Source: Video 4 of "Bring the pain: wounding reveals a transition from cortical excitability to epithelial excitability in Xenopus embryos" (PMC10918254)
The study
The authors use a pulsed laser to wound cells in living Xenopus laevis embryos at different stages, from zygote to gastrula, and film how the cell cortex, the cell-cell junctions and the surrounding cells behave.

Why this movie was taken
It is the gastrula-stage F-actin example, made to compare with wounds in earlier embryos. Embryos were injected at the one-cell stage with mRNA for a fluorescent UtrCH probe, which labels F-actin; whether the eGFP or mCherry version was used here is not stated. Single greyscale panel, live confocal view of the surface of the animal hemisphere; brighter means more F-actin probe. The embryo is gently compressed under a coverslip. Movie width is 200 µm. There are 40 frames; no clock, scale bar or wound label is visible in the frames supplied, and the frame interval is not given.

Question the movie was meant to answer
Does F-actin change after a laser wound at this stage and, if so, where and when?

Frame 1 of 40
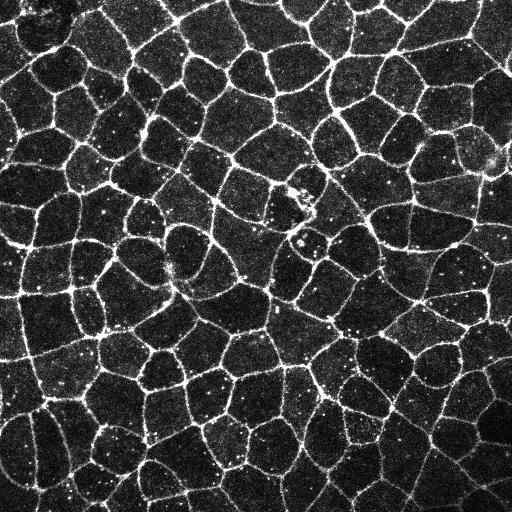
The outer epithelium of the gastrula's animal hemisphere is a sealed sheet of polarised cells, each carrying a thin apical actin cortex and joined to its neighbours by an actomyosin belt anchored at the apical junctions. Adhesion through these belts lets the sheet hold tension while cells divide and rearrange, and keeps the embryo sealed from its surroundings. UtrCH binds F-actin, so it outlines the junctions strongly as a continuous network around cells mostly 15–25 µm across, with fainter signal over the apical cortex between. Many borders are fairly straight and vertices are often brighter, consistent with a tensed network, though the frame does not measure force. Small puncta in many cells are probably short protrusions or actin patches. A two-lobed cell left of the centre is pinched by a cleft, with a fuzzy F-actin spot between its lobes, so it is probably in late cytokinesis.

In zygotes and early embryos, a laser wound triggers calcium entry and Rho GTPase activation, which build a contractile actin ring within the damaged cell. Here the wound is small relative to a tissue of many small cells, so repair could involve the cell's own cortex, its junctions or its neighbours.

For now the sheet looks intact, with no actin ring recognisable as a wound response. One irregular actin-rich cluster between small cells above the centre already exists; it could be a dying or extruding cell or earlier damage, so it should not be credited to a later wound.

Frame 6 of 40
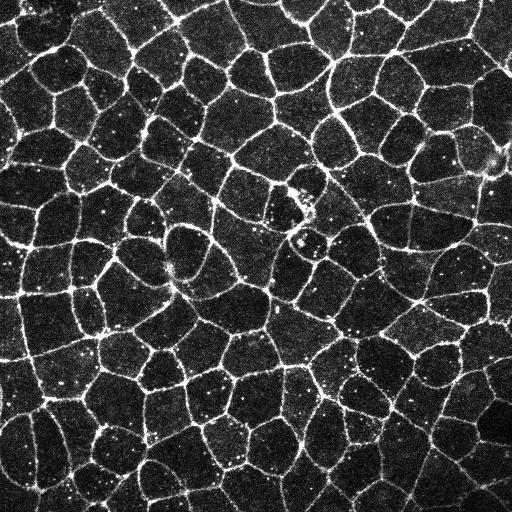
The epithelium holds steady over these six frames. Each cell keeps its neighbours, and the junctional F-actin belts keep their course and vertices, with no border recoiling, breaking or thickening beyond frame-to-frame flicker. Since F-actin in such belts is known to turn over continually, an unchanged outline probably means that assembly matches disassembly and that pulling forces are balanced across the junctions, rather than that the actin is static. Some puncta over the apical surfaces shift or change brightness while the borders stay put, which would fit short-lived protrusions or cortical patches remodelling locally.

The actin-rich cluster between the small cells above the centre persists without recruiting a ring or drawing its neighbours inward, which supports treating it as an older feature. No laser wound response is recognisable yet, so this stretch serves as a baseline: later local loss or accumulation of F-actin can be compared with a sheet that was stable beforehand.

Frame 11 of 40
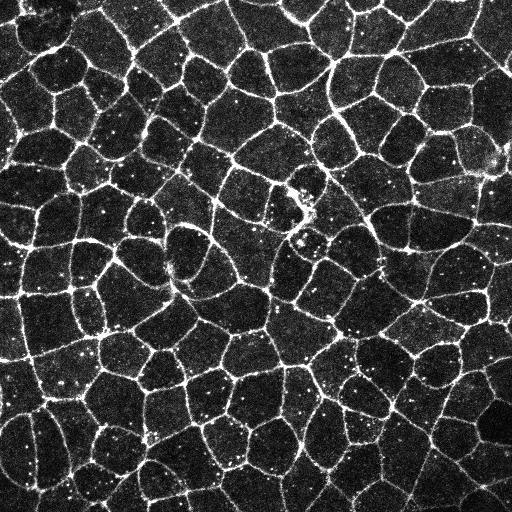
The epithelium stays in its steady state. From frame 6 to frame 11 the cells keep the same neighbours, and their junctional F-actin belts keep the same course and strength. The two-lobed cell left of the centre keeps its cleft and the F-actin spot between its lobes, so its division does not visibly advance over this stretch. No belt breaks or recoils, and no cell builds a cortical ring, so there is still no recognisable wound response. The baseline therefore now extends through frame 11, with nothing yet to show whether or where a laser pulse has been delivered.

The actin-rich cluster between the small cells thickens slightly and gains a little F-actin, while the borders around it hold their position. It is thus probably still being remodelled locally without pulling measurably on the neighbours, as would fit a slow extrusion or persistent cell debris better than a closing wound. Most apical puncta elsewhere stay where they were, while some appear, fade or shift against the stable borders. They are therefore probably fairly long-lived cortical structures, with limited turnover within a mechanically balanced sheet.

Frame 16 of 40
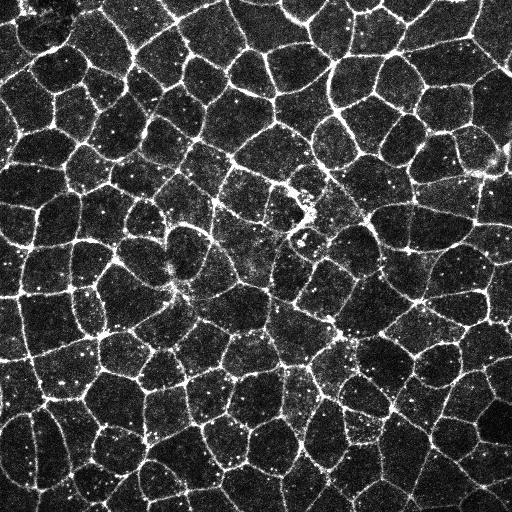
The epithelium leaves its steady state and mounts a probable wound response, first in one cell and then across many. The large cell between the two-lobed cell and the older actin-rich cluster gains a hazy apical patch near its lower border, faint at frame 13, brightest at frame 14 and already fading by frame 16. It follows a dimming that crosses the end of frame 12 and the start of frame 13, which is an optical interruption rather than actin loss and probably marks the laser pulse. So brief a patch could be early F-actin assembly at the damage, or a change in local light emission caused by the pulse; one probe cannot separate these.

By frame 16, roughly a quarter of the cells, some several cell diameters away, carry slightly more diffuse and speckled apical F-actin, while the junctional belts keep their course. Direct damage to one cell would not explain such reach; a spreading signal would, such as calcium or released ATP. Neither is imaged here, but in Xenopus ectoderm nucleotides released by wounded cells drive F-actin assembly through a purinergic receptor (PMC12516192). No hole, closing ring or inward pull is visible yet, so actin assembly apparently precedes any large contraction.

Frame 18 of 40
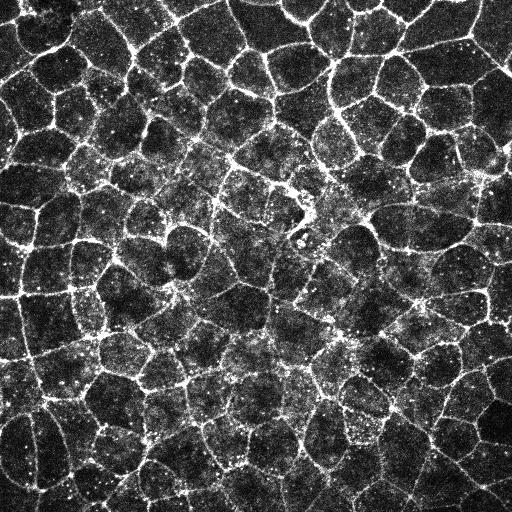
The apical actin response strengthens and spreads through the epithelium. In frame 17, medial F-actin clearly rises in about a quarter of the cells, above as well as below the suspected wounded cell; by frame 18 about half have responded and the signal reaches farther out, as haze and fine speckles. The signal is patchy, with the two-lobed cell and the large cell below the suspected target staying comparatively dark, so cells seem to differ in their response. This outward progression supports an intercellular signal, possibly calcium activating Rho GTPases and cortical actin assembly, though neither is imaged.

Several junctional belts in the responding region become fuzzier or broken into puncta, while many outer borders stay sharp. Much of this is lost contrast, because the cortex beside them brightens. The belts around the weakly responding cell below the target also lose about a tenth of their own signal, so some junctional actin is probably being lost there. Cells keep their neighbours and nearly the same outlines, so the medial actin has not produced clear contraction. In the suspected target the hazy patch is gone and its place is becoming darker than the rest of the cell, as if cortex were missing there; it has no ring.

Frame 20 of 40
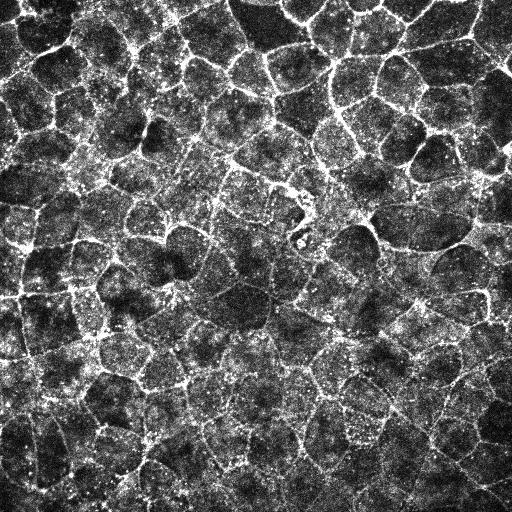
The epithelium passes its actin response on to cells farther out, now reaching every side of the field, with nearly nine in ten cells responding. At the left edge, several cells that were dark in frame 18 gain faint clouds of apical F-actin by frame 19 and bright, blotchy ones by frame 20. The blotches often appear off-centre or beside a junction, so cortical assembly probably starts in local patches within each cell. Since some cells, such as the large one at the top, stay dark, a general brightening of the image does not explain the rise.

The onset is ordered by distance. Cells within about 60 µm of the suspected wound respond almost together around frame 17, and those farther out follow about one frame later per 20 µm. This supports a signal spreading from one point, perhaps calcium or ATP. Only the farthest cells along the top clearly lag. Belts lose contrast in the same outward order and hold around the unresponsive top cell, which a uniform loss of focus would not produce. Neighbours and outlines barely change. In the suspected target a dark area about 7 µm across is now plain, with no ring, so strong contraction has not followed.

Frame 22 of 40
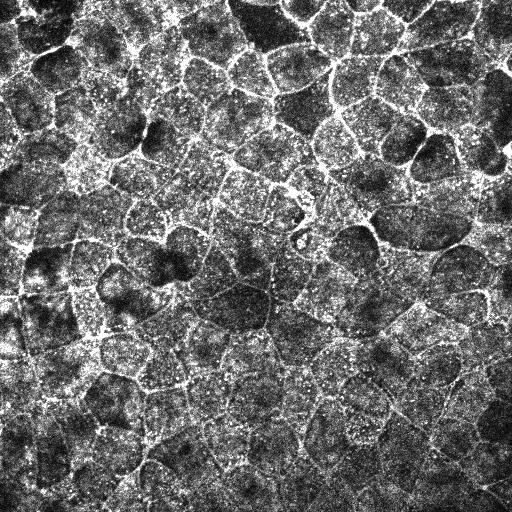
The epithelium is now filling in its medial apical F-actin as the last outer cells join. Cells along the top and upper right gain haze and speckles through frames 21–22. In the upper left, off-centre patches broaden over much of the apical surface, and one small cell near the left edge becomes almost evenly bright. Local assembly sites within a cell therefore probably expand and merge into a denser cortical meshwork. The large cell at the top hardly responds, although its cortex was brighter than most before the wound, so a lack of probe is an unlikely reason.

Dividing and recently divided cells respond unevenly. The two-lobed cell and pairs at the upper left and upper right stay dark on either side of their shared border, and the F-actin spot between the two lobes has lost more than half its signal. The apex may dip below the focal plane there, or young cortex may respond poorly.

Some shared borders lose contrast against the brighter cortex. The one dividing the elongated pair right of the older cluster is barely traceable, but its own signal has not fallen; the flanking cortex has caught up, so nothing suggests fusion. Belts near the wound do lose some F-actin. The suspected target's dark area has grown to about 8 µm across, with no ring or coordinated inward pull.

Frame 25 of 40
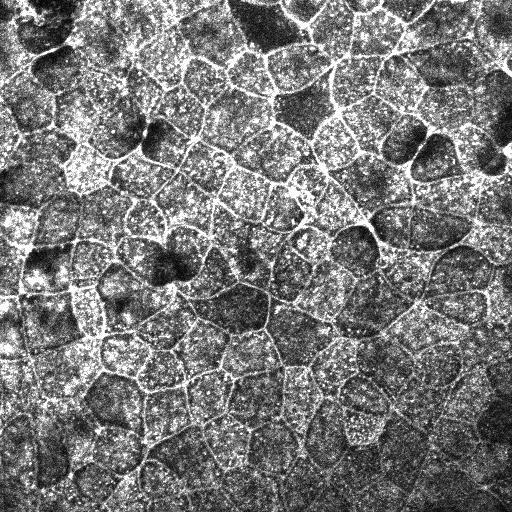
The epithelium now begins to rebuild its junctional F-actin while the medial apical cortex keeps filling, to roughly three times its resting brightness. Through frames 23–24, belts that had blurred or broken into puncta start to sharpen near the suspected wound, and by frame 25 thin continuous borders run through much of the central sheet. They still stand out from the cortex far less than before the wound, and contrast in the outer sheet is only reaching its lowest point. The border dividing the elongated pair right of the older cluster reappears in its former place, so those cells had stayed separate.

Belt contrast bottoms out first near the wound and about three frames later at the periphery. It therefore follows the response outward, which favours transient remodelling in each cell over a shift of focus. Belts around the weakly responding cell below the target, which had lost over a quarter of their signal by frame 21, are now recovering. Some junctional actin had thus been lost there, whereas elsewhere much of the fading was masking by bright cortex.

The suspected target keeps a dark patch about 8 µm across. Coarse F-actin begins to gather along its lower-left border and beneath the patch by frames 24–25, the first local build-up around the probable damage, though not a closing ring.

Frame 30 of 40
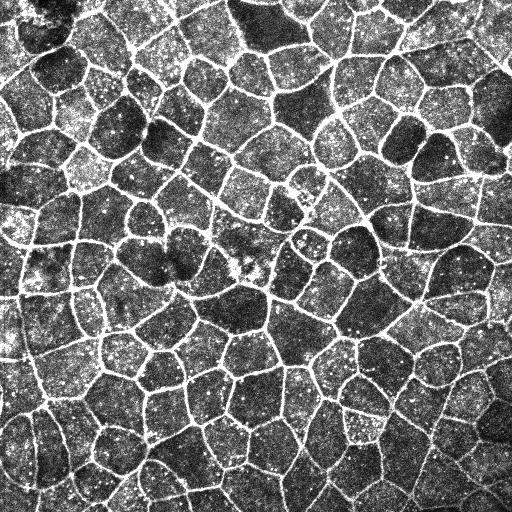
The epithelium is now winding down its tissue-wide medial actin response while its junctional belts strengthen. Medial F-actin peaks around frames 26–27, then haze and speckle fade from most apical surfaces. Belts in the central sheet thicken from frames 26–27 and those at the lower right follow by frames 29–30; near the wound they already exceed their starting brightness. This order fits a transient signal subsiding outward, with cortical actin disassembling and F-actin building at junctions, perhaps reinforcing them. Breast epithelial cells likewise concentrate actin at their edges after an ATP-triggered calcium rise (PMC12071985). Some small cells stay bright, so recovery varies from cell to cell.

The suspected target behaves differently. It adds coarse F-actin clumps around a dark core near its lower border, which shrinks from roughly 55 µm² at frame 25 to about 10 µm² by frame 30, and the clumps brighten as its neighbours dim. Such lasting local assembly makes this the likely wound site and suggests cortical repair within one cell. The clumps form at most an uneven, partial ring, and neighbours are not drawn inward by a measurable amount.

In the two-lobed cell, the F-actin lost between the lobes begins to return, so its division apparatus seems to share in the transient and its recovery.

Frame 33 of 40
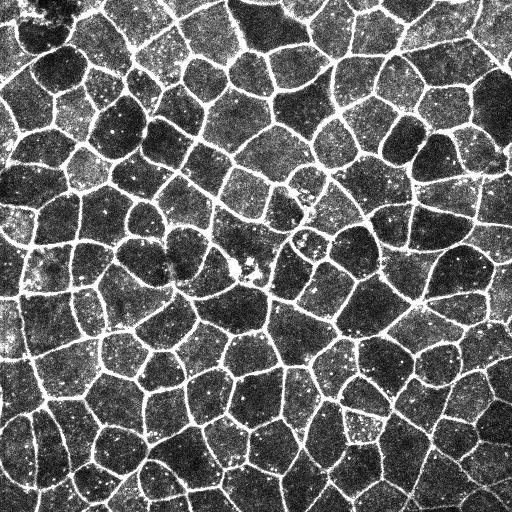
The epithelium is recovering cell by cell, while the wounded cell holds the F-actin it has built. Between frames 30 and 33 medial haze and speckle thin across most apical surfaces to less than half of their peak rise, leaving scattered puncta, and the junctional belts stay continuous and strong. Cells farthest from the wound, which responded last, keep more of their medial F-actin, as if each cell runs a transient of roughly similar length after its own onset. Some left-edge cells are still patchily bright. The underlying signal has probably ended, letting cortical disassembly outpace assembly.

In the wounded cell, the coarse clumps stop spreading after about frame 31 and settle into dense masses against its lower-left border and around a small residual dark core. Their brightest parts are at the top of the display range, so some further gain could be hidden. This local persistence fits repair actin compacting at the damage, with the border perhaps acting as an anchor. There is still no smooth ring, and the neighbours keep their outlines. Laser-wounded HeLa cells also enrich F-actin without forming a contractile ring (PMC6636100).

The two-lobed cell keeps its cleft, and F-actin continues to return between the lobes along a faint, incomplete border. This restores an existing structure and does not show that division has advanced.

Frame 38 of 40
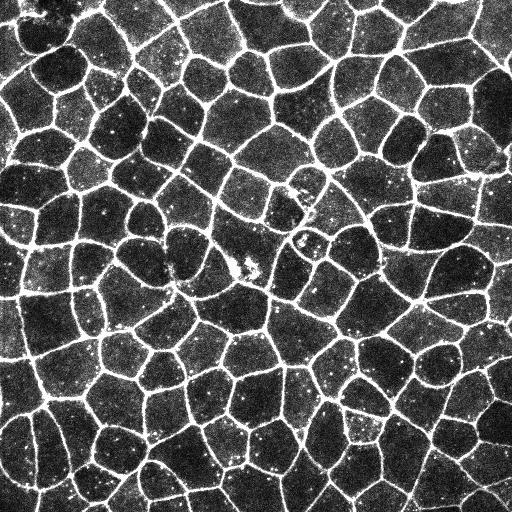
The epithelium is approaching its resting state, leaving its strongest lasting F-actin at the wound and along the belts. About a quarter of the peak medial rise remains by frame 38. The left-edge cells lose their blotchy F-actin through frames 34–36 and look almost even, the farthest cells dim last, and the speckled small cell at the lower right also dims. This fits a finite cortical transient in each cell, with disassembly outpacing assembly once the signal ends. Junctional belts stay strong and continuous, with F-actin signal roughly 40% above its pre-wound level.

The wounded cell also clears haze and puncta from the rest of its apex but keeps dense F-actin masses at its lower-left border and just beside it. They change little apart from slight compaction, so repair actin has probably shifted from net growth to maintenance. No smooth ring forms and neighbours are not drawn in.

In the two-lobed cell, the F-actin between the lobes stays patchy and holds somewhat below its level before the wound, while the cleft keeps its shape. Cytokinesis therefore does not visibly advance over these frames, and the new junction remains incomplete.

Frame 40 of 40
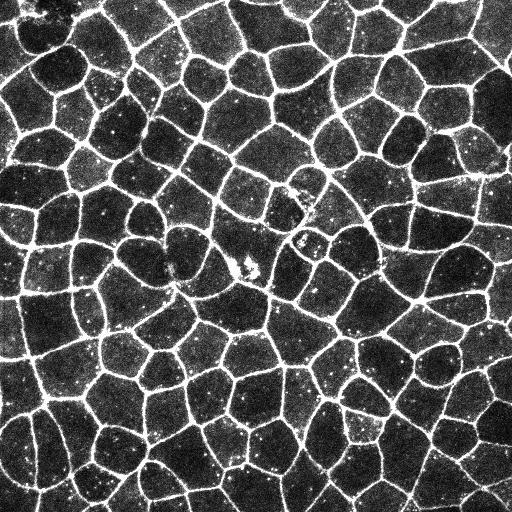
The epithelium settles further toward its resting state. Over these last frames no new wave of medial F-actin appears: apical surfaces carry only thin haze and scattered puncta that keep dimming slowly, and the junctional belts hold their course while easing slightly from their peak. Assembly and disassembly are therefore close to balance but not quite back to it. The wounded cell still keeps its dense F-actin masses at and beside the lower-left border. They neither disperse nor draw in its neighbours, so local repair actin outlasts the tissue-wide transient, although F-actin alone cannot show whether the membrane has resealed.

Between the two lobes of the dividing cell, the border remains faint midway and patchy below, much as it was before the wound. The new junction is still unfinished, so division has paused or runs too slowly to see here.

Overall, the wound probably triggered two F-actin responses: a reversible apical one that spread through many cells, and a slower, persistent one at the damage. The spread suggests a relayed signal, perhaps calcium, which this movie does not test.

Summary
The gastrula's outer epithelium is a sealed sheet whose cells carry a thin apical actin cortex and are joined by junctional F-actin belts. The sheet stayed stable through frame 11. After an optical interruption in frames 12–13, probably the pulse, one cell near the centre showed a hazy patch that peaked at frame 14 and faded into a dark area by frames 18–20. Medial F-actin rose faintly in surrounding cells by frame 16, almost together within about 60 µm at frame 17, then about one frame later per 20 µm, reaching every edge by frames 20–22. It peaked near frames 26–27 at roughly three times resting brightness. Belts lost contrast in the same outward order, partly because the cortex beside them brightened and partly, near the wound, by real loss, and regained it by about frames 29–31. From frames 24–25 the target cell gathered coarse F-actin clumps around a shrinking dark core; these stopped growing near frame 31 and persisted to frame 40. About a quarter of the medial rise remained at frame 38. Cells kept their neighbours and outlines, with no measurable inward pull. A relayed signal such as calcium or ATP probably drove the tissue-wide phase. Frame intervals are unknown, so speeds cannot be given.

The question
Yes, F-actin changes, in two places and phases. A reversible medial apical rise begins around the target by frame 16, spreads through nearly all cells by frames 20–22 and fades from about frame 27 to the end, with belts losing and then regaining contrast. A slower, lasting accumulation forms inside one cell from frames 24–25 and persists to frame 40, without a smooth closing ring. The movie answers clearly that F-actin changes and where, but not what carried it: the pulse and wound site are inferred, and there is no unwounded control beyond the stable frames before the pulse. The study's companion calcium movie of a wounded late gastrula shows a wave crossing many cells and then subsiding, while calcium signal stays high at the wound. The same pattern makes calcium a plausible cause of both phases, but it was filmed in another embryo. Frames 1, 14, 20, 26 and 40 show the sequence best.

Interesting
First, junctional belts end roughly 40% brighter than in frame 1, though apices have mostly cleared. Cells may reinforce junctions after the signal, as breast epithelial cells do when ATP raises their calcium (PMC12071985). Confidence is moderate: the changes follow the wave outward and are weak around the unresponsive top cell, which argues against refocusing, but bright belts saturate the display. Z-stacks with E-cadherin and myosin markers, plus laser cuts of junctions to measure tension, would test it.

Second, the large cell at the top barely responds beside strongly responding neighbours, although its cortex was brighter than most before the wound. Too little probe is therefore unlikely; it may receive less signal or respond less to it. Imaging calcium, active RhoA and a membrane reference together with F-actin would separate these.

Third, strong medial actin came without visible contraction, whereas wounded-cell lysate or ATP makes Xenopus ectoderm contract (PMC12516192). The coverslip may resist shortening, myosin may not be engaged, or balanced pulling by all cells may cancel. Confidence in the absence of movement is high, in its cause low; myosin imaging and uncompressed embryos would test it.

